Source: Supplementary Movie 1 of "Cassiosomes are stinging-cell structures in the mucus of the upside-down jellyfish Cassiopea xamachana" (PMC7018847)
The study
The authors collect mucus released by lab-reared C. xamachana medusae and examine what is suspended in it, using microscopy, histology, microfluidic devices, molecular biology and proteomics. They give the name cassiosomes to microscopic cellular bodies found in the mucus.

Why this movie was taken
It is part of the basic description of live cassiosomes in seawater. No prey is shown or added according to the supplement. The view is transmitted light with no fluorescent marker; colours are natural, and the paper identifies amber spheres inside live cassiosomes as Symbiodinium, the jellyfish's symbiotic algae. The paper gives cassiosome diameters of about 100 to 550 µm. Single panel; the first and last frames appear to differ in magnification, so the file may join more than one clip. No clock or scale bar is visible in those frames; frame interval and playback speed are not stated, and many frames are duplicates. The microscope used for this particular movie is not stated.

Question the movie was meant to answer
How do individual cassiosomes behave over time once isolated, and do they differ from one another?

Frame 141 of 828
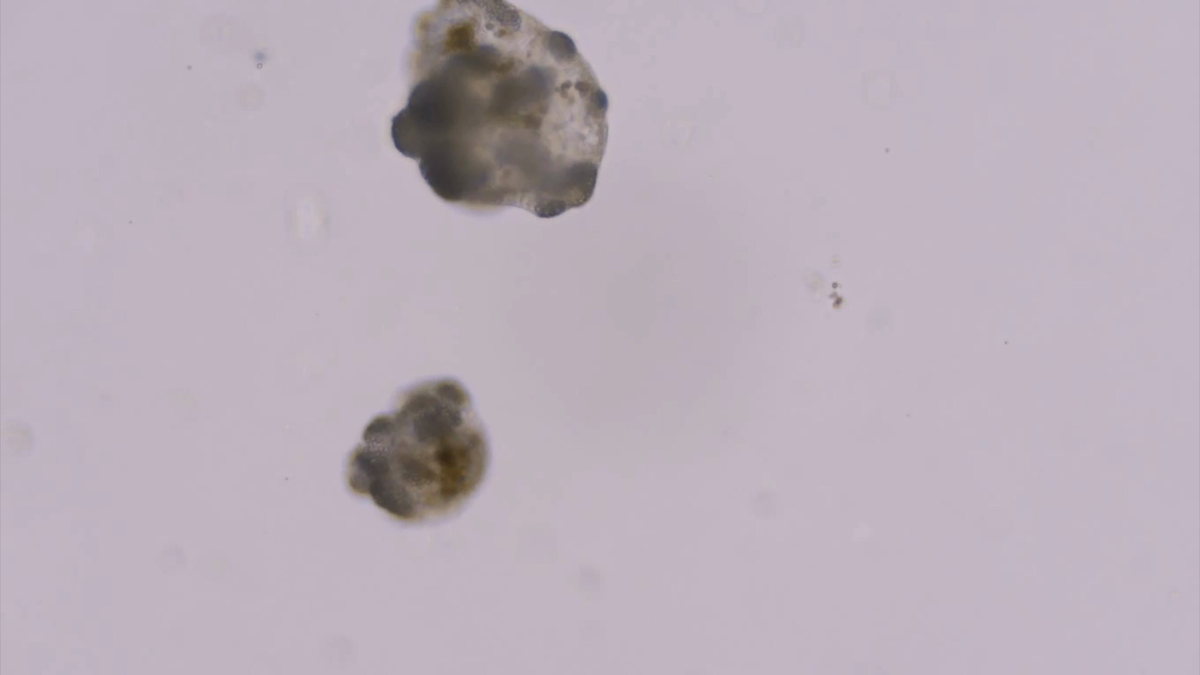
Cassiosomes are small multicellular bodies that *Cassiopea* releases in its mucus, and here two of them lie free in seawater, so whatever they do next cannot depend on the parent medusa. The authors title this clip random motion. From published work, a cassiosome has an outer cell layer dense in nematocytes (stinging cells), often clustered, around a mesoglea core whose amoebocytes may host algae, and it moves by cilia (described in the related *C. andromeda*, PMC10826341). The cilia would supply propulsion and the nematocysts the sting, probably allowing the jellyfish to harm prey or intruders without direct contact. With no prey in view, this clip asks how isolated cassiosomes behave on their own and how much they differ.

Both bodies look intact, with dense, rounded lobes bulging from a defined margin; these are probably thickened clusters of surface cells, including nematocytes, though cell types cannot be identified here. The larger one, partly out of view, has a translucent window between its lobes, consistent with a cell-poor core. The smaller one is more compact and holds a conspicuous amber patch, consistent with grouped Symbiodinium, whereas the larger shows only a small patch near one end. They therefore already differ in size, shape and apparent algal load. Individual cilia are not resolved, and a single frame cannot show whether either body is swimming or rotating.

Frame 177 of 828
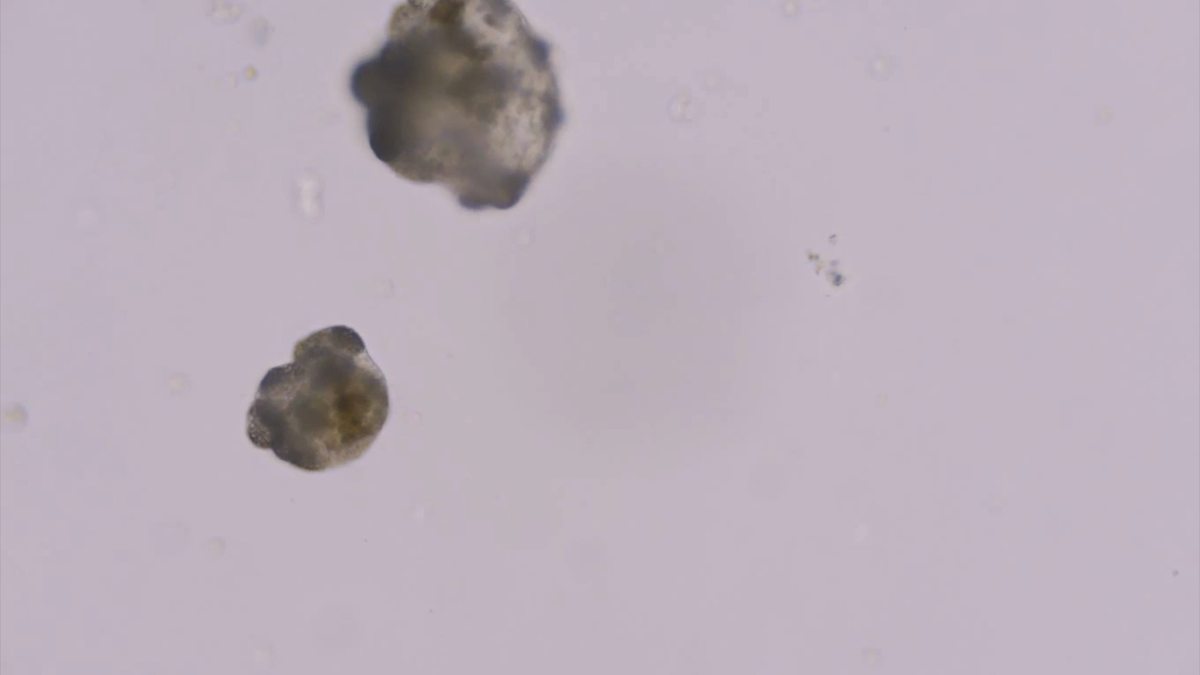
The cassiosomes travel independently through the seawater, most likely by ciliary propulsion. For most of the interval the nearby particle cluster stays almost in place, while the smaller cassiosome moves sideways by about 0.7 of its own width. The larger one covers a little under half that distance, and their slight vertical movements are initially opposite. A uniform current would not produce this mismatch, although local flow at different depths remains possible, and beating cilia are still not visible. The late shift toward the upper edge is shared with the particles, so it says nothing about swimming.

The two also differ in turning. The smaller cassiosome keeps its lobe arrangement and amber patch on the same side, ending within a few degrees of where it began, so it is mainly translating. The larger one rotates steadily clockwise by about 20° as it drifts, swinging its lower lobe round, so its ciliary push probably carries some torque as well as thrust; a changing focal plane blurs its edge meanwhile. Neither body shows clear contraction or breakup.

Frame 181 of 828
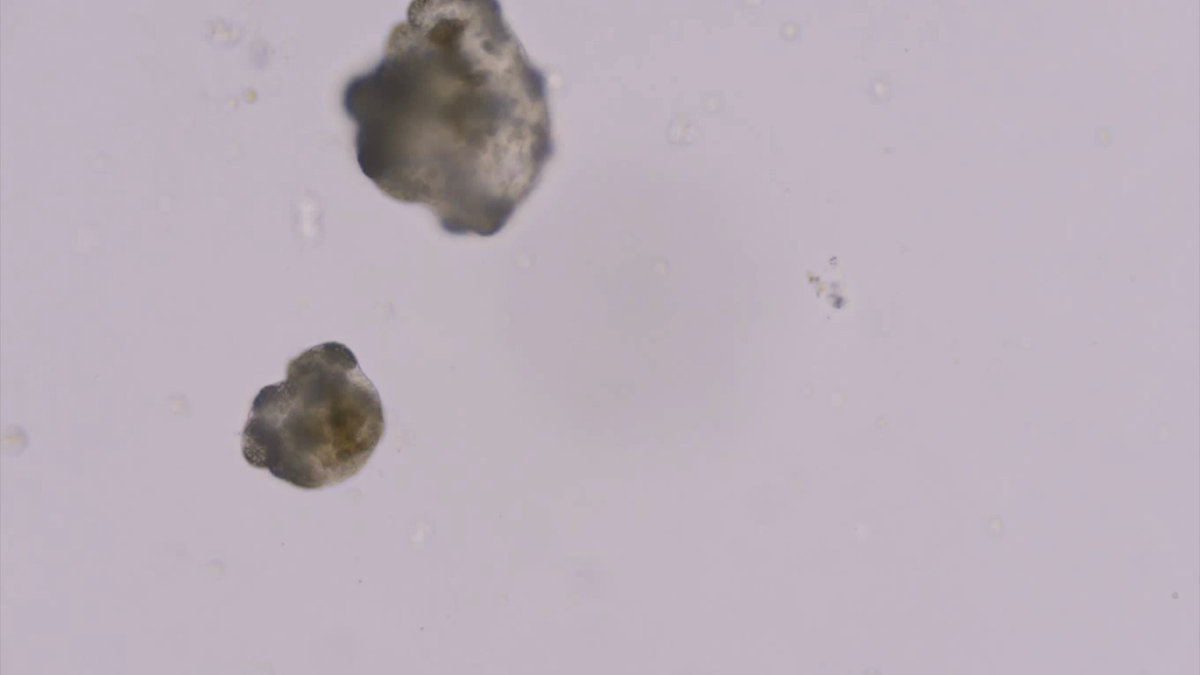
Both cassiosomes keep moving slowly under what is probably their own ciliary drive, and they still follow different courses. Most of the apparent rise and fall is shared by the suspended particles, so it reflects the stage or field moving. Measured against those particles, both bodies drift gradually to the same side, the larger slightly farther, while the smaller edges toward its neighbour and the larger edges toward it, so the gap narrows slightly. Chance courses or flow differing with depth could explain this; nothing here shows attraction.

The smaller cassiosome holds its orientation, with lobes and amber algae unmoved relative to each other, so it is gliding rather than spinning, while the larger adds about 5° to its slow clockwise turn. Bright speckling in the smaller one's outer lobes would fit packed nematocysts, though other granular cells could look similar. The field shift brings more of the larger body into view, including a compact brownish patch near its far end, possibly Symbiodinium. Neither body visibly contracts or sheds cells.

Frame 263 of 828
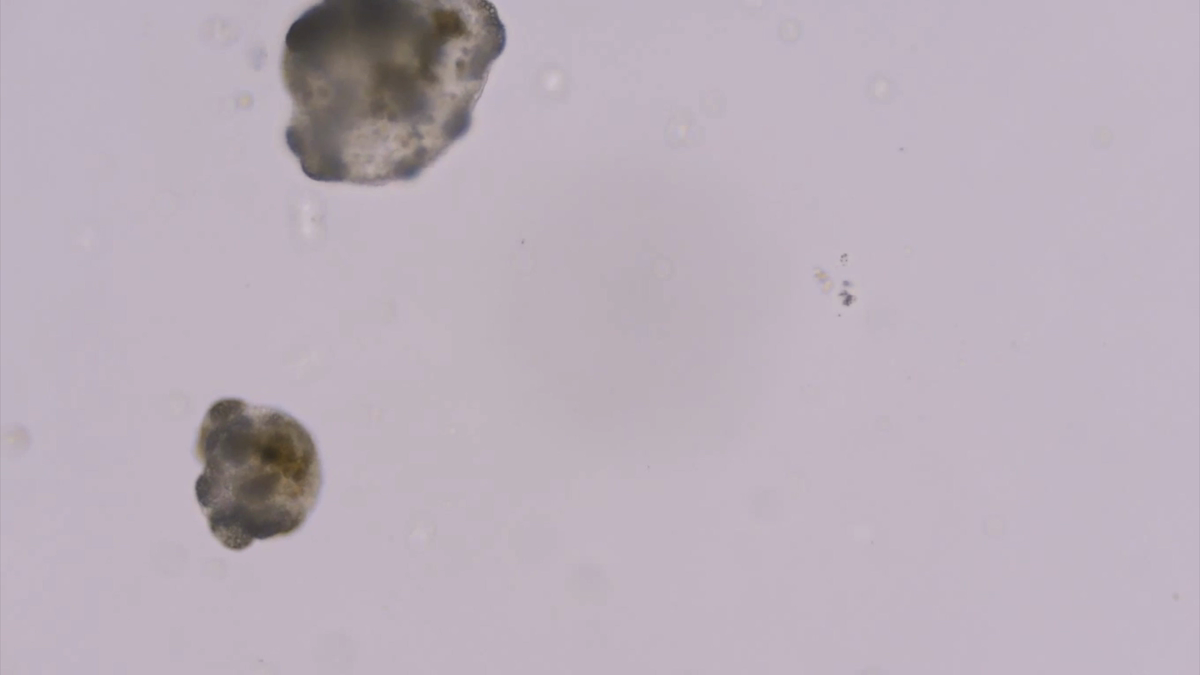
The smaller cassiosome now begins to turn as it glides, while the larger keeps turning as before, so the neighbours rotate in opposite senses. The smaller swings its lobes and algal patch together by roughly 40-50° anticlockwise, mostly in the first two-thirds of the interval, then travels on with little further turning; its torque therefore comes and goes within one clip. The larger carries its lower lobe and brownish patch a further 50-55° clockwise, about half again as fast in the later part, bringing its total to roughly a quarter-turn. Their paths diverge, reversing the earlier slight approach and weakening any idea of attraction.

Cilia spread unevenly over a lobed surface would probably give an off-centre thrust, so each body would turn according to its own shape, and a change in which cilia beat, or a tilt of the body, could switch the turning on and off. A simple shared current would not readily turn neighbours oppositely, though local eddies or their own ciliary flows could contribute. The particle cluster blurs with them during a brief refocus, so it lies at a broadly similar depth; it barely moves, which strengthens the case for self-propulsion. Both keep their lobes and algae, showing no visible shedding or contraction.

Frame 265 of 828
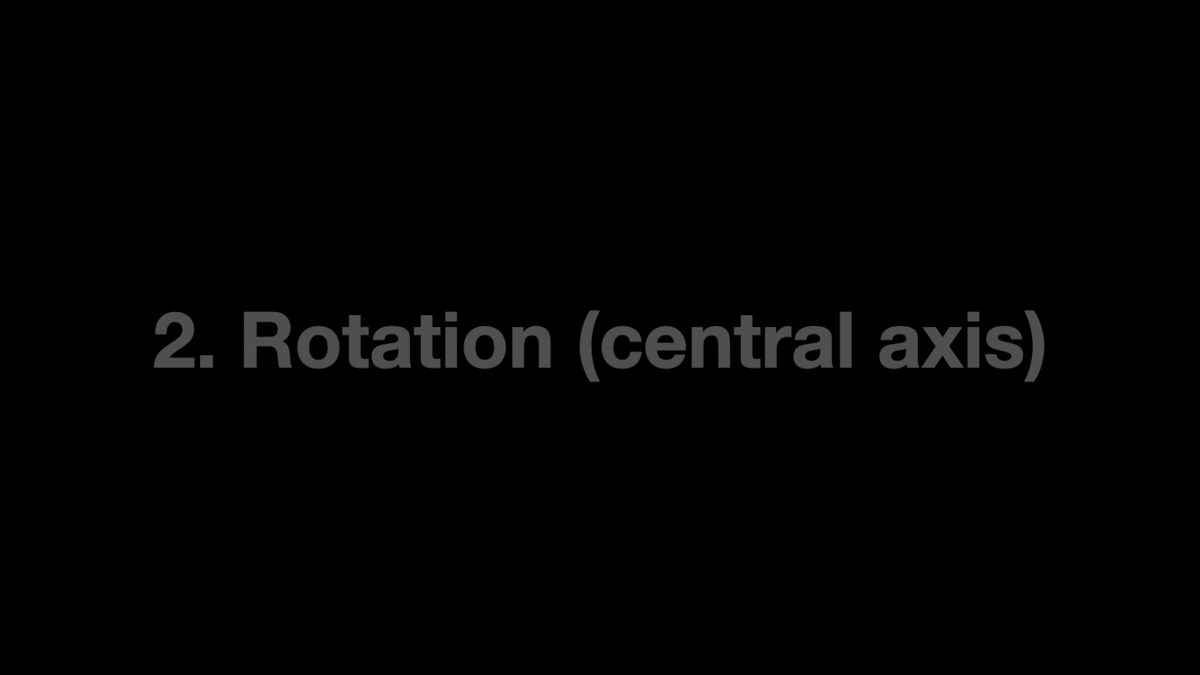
No cassiosome is in view now: the film of the first pair, titled random motion, has ended, and a title card announces a second category of behaviour, rotation about a central axis. The authors therefore treat spinning as a distinct way for a cassiosome to move, whereas the first pair mainly travelled and turned only partway, the larger by about a quarter-turn.

The same cilia could probably produce both. If their forces add up in one direction, the body glides; if they push around the circumference in the same sense, the pushes largely cancel as thrust but add as torque, so it spins nearly in place. The balance would depend on where the cilia sit and how the lobes shape drag, which could make individuals differ. This card does not test that idea. The next clip may show other cassiosomes, so a change in behaviour there should not be read as the first pair switching from gliding to spinning.

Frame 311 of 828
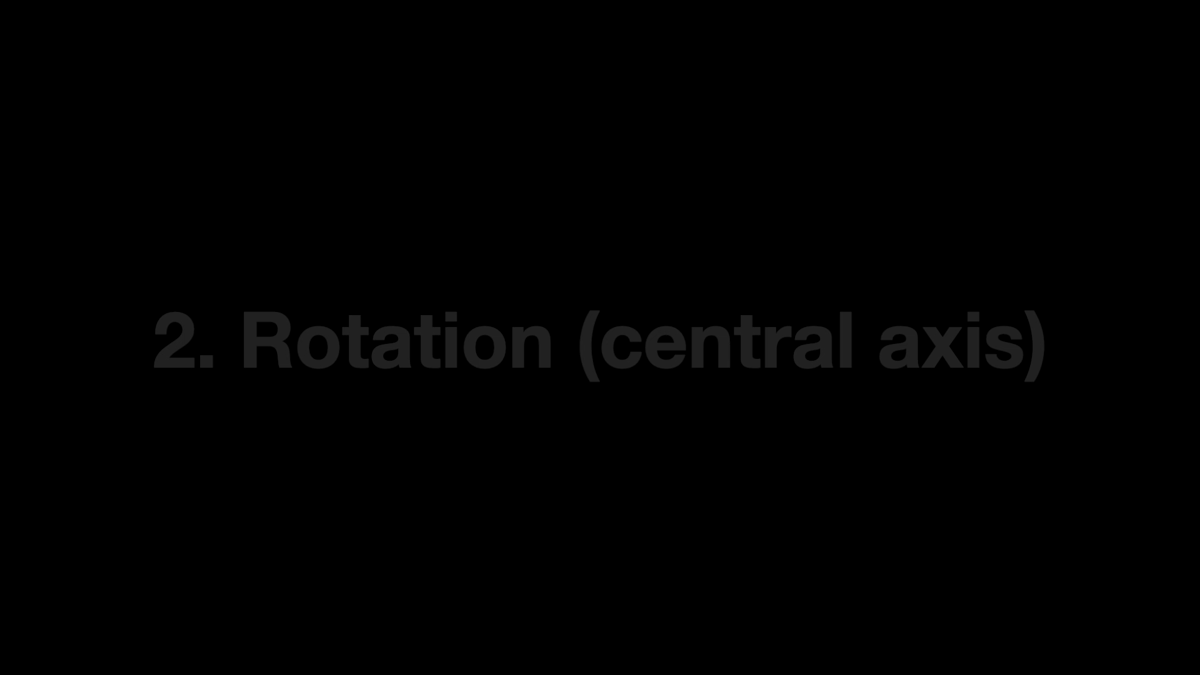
No cassiosome is in view during this interval; the title announcing rotation about a central axis simply stays up and then fades, so it adds no evidence about how these bodies move or how long any behaviour lasts.

The wording does give the coming clip something to test. A cassiosome truly spinning about its own centre should carry its lobes and any algal patch around a midpoint that stays nearly still relative to suspended particles, turn after turn and in a steady sense. That would fit cilia driving all around the surface in a coordinated direction. If its midpoint instead traces a circle, an off-centre thrust is more likely, as I suggested for the partial turns of the first pair. If nearby particles circle at the same rate, an eddy could be turning the body passively.

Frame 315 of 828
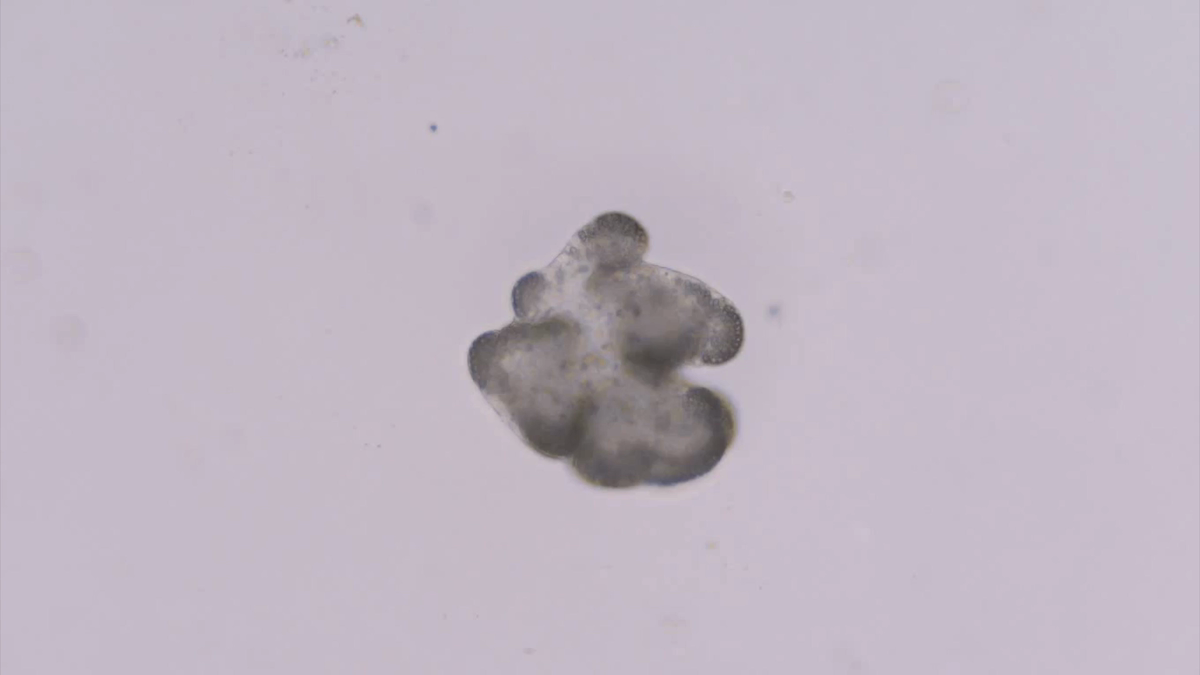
A different cassiosome now floats alone in seawater, and its build suggests how the stinging surface sits on the core. Its outer layer thickens into about six dense, rounded lobes, joined in places by a thin, clear margin that probably marks a much thinner cell layer over mesoglea-like material. The translucent area between the lobes, with scattered small cells or granules, fits that cell-poor core. Closely packed beads at the lobe rims are consistent with nematocysts in nematocytes, more clearly than the speckling in the first pair, though other granular cells remain possible.

It has no conspicuous amber patch, only a few faint yellowish specks centrally, so it apparently carries fewer Symbiodinium than the smaller earlier body. If it spins, a large algal cluster is not required for that motion. Its uneven lobes and deep cleft make good landmarks, but this single view does not yet show rotation or beating cilia.

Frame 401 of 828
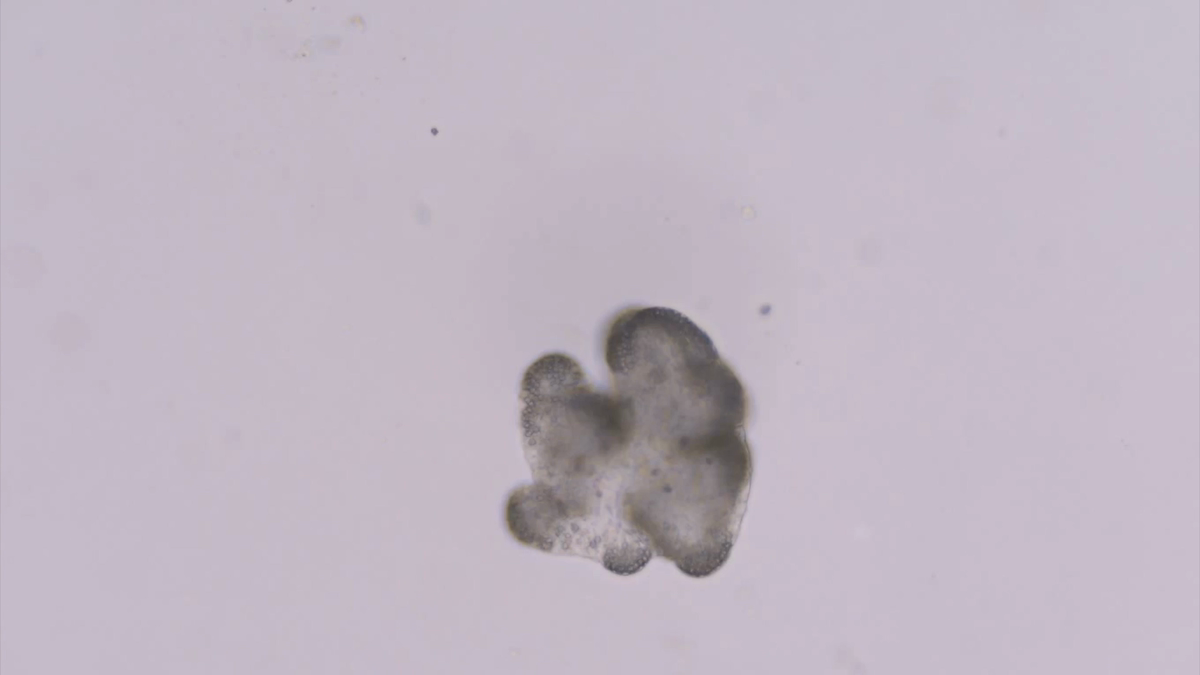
This cassiosome is spinning under its own power, probably because cilia around its rim push in the same rotational sense and build up torque. Its deep cleft swings anticlockwise from the side to the top, and all its lobes keep their order, so the body turns as one unit through about 120°, roughly a third of a turn. The turn never reverses, and it runs about half again as fast in the second part, although some tilting could exaggerate that change.

The spin is not perfectly in place, and its departure is orderly: the midpoint follows an anticlockwise arc with a radius of only about a fifth of the body's width, advancing around it by the same angle as the lobes turn. The body therefore pivots about a point inside itself but off its midpoint, as a small steady thrust added to a large torque would make it do, so this looks like a very tight circle rather than a pure spin. Neighbouring particles neither circle nor drift with it, which argues against an eddy, unless they are stuck to the glass. The lobe edges blur and sharpen unevenly, consistent with slight tilting as well as refocusing. Conspicuous algal patches are evidently unnecessary for rotation, but beating cilia remain unresolved.

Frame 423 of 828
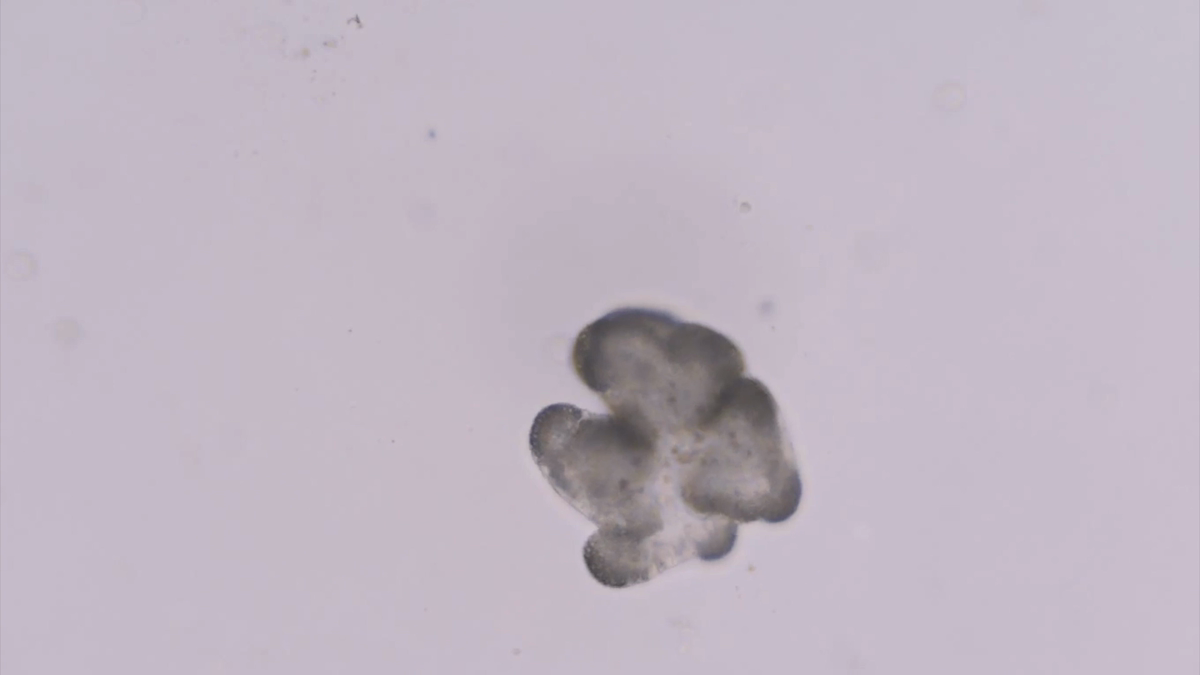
The cassiosome keeps spinning anticlockwise, so the torque, probably from its cilia, is sustained rather than a brief burst. Its lobes and deep cleft all advance by about 30-35° without reversing, bringing the turn followed so far to a little over 150°, still short of half a rotation. The lobes keep their order and approximate spacing, which fits a stiff body turned from its surface rather than one steering by contraction. The midpoint moves by about an eighth of the body's width while neighbouring particles barely move, and it stays on the same tight arc as before, now nearly half a circle. That persistence fits a small thrust fixed to the body and carried round with it.

A change of focus midway accounts for much of the altered appearance, because the particles blur or sharpen at the same moment. The new focal level shows a thin, clear margin joining two beaded lobes and brings small yellow-brown granules into view in the paler core. These could be a few Symbiodinium, visible now because of their depth, so the earlier impression of few algae remains provisional.

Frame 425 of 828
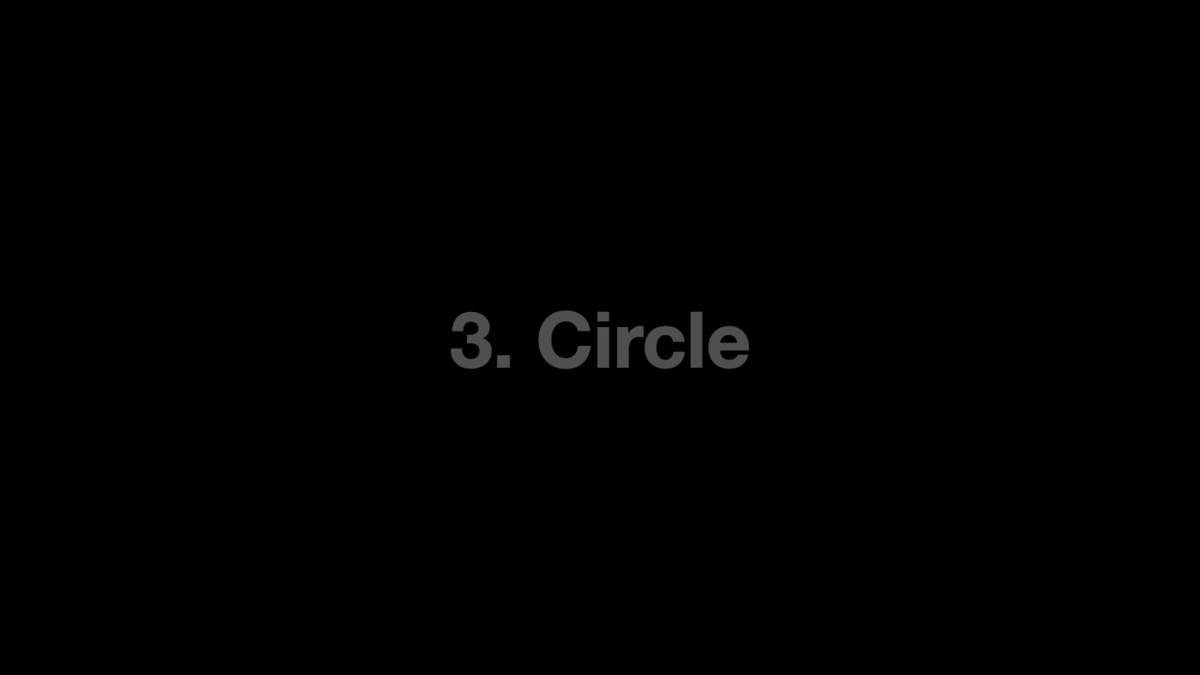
No cassiosome is in view now; the spinning clip has ended after less than half a turn, and a title card introduces a third behaviour, a single word, circle. The authors thus probably separate spinning about the body's own centre from travelling around a loop, though the card itself is no evidence of how such a loop is driven.

Circling need not require a new mechanism. At this size, viscous drag stops a body almost as soon as its cilia stop pushing, so a steady thrust combined with a steady torque would carry it around a loop, wider when thrust dominates and tighter when torque does. The spinner already showed such a mixture, its midpoint following an arc about a fifth of its width in radius. If circling is the same motion with more thrust, a circling cassiosome should keep roughly the same lobe facing the loop's centre and turn once per circuit, while suspended particles stay put. Particles circling with it would instead suggest an eddy, and drag from nearby glass could also bend its path.

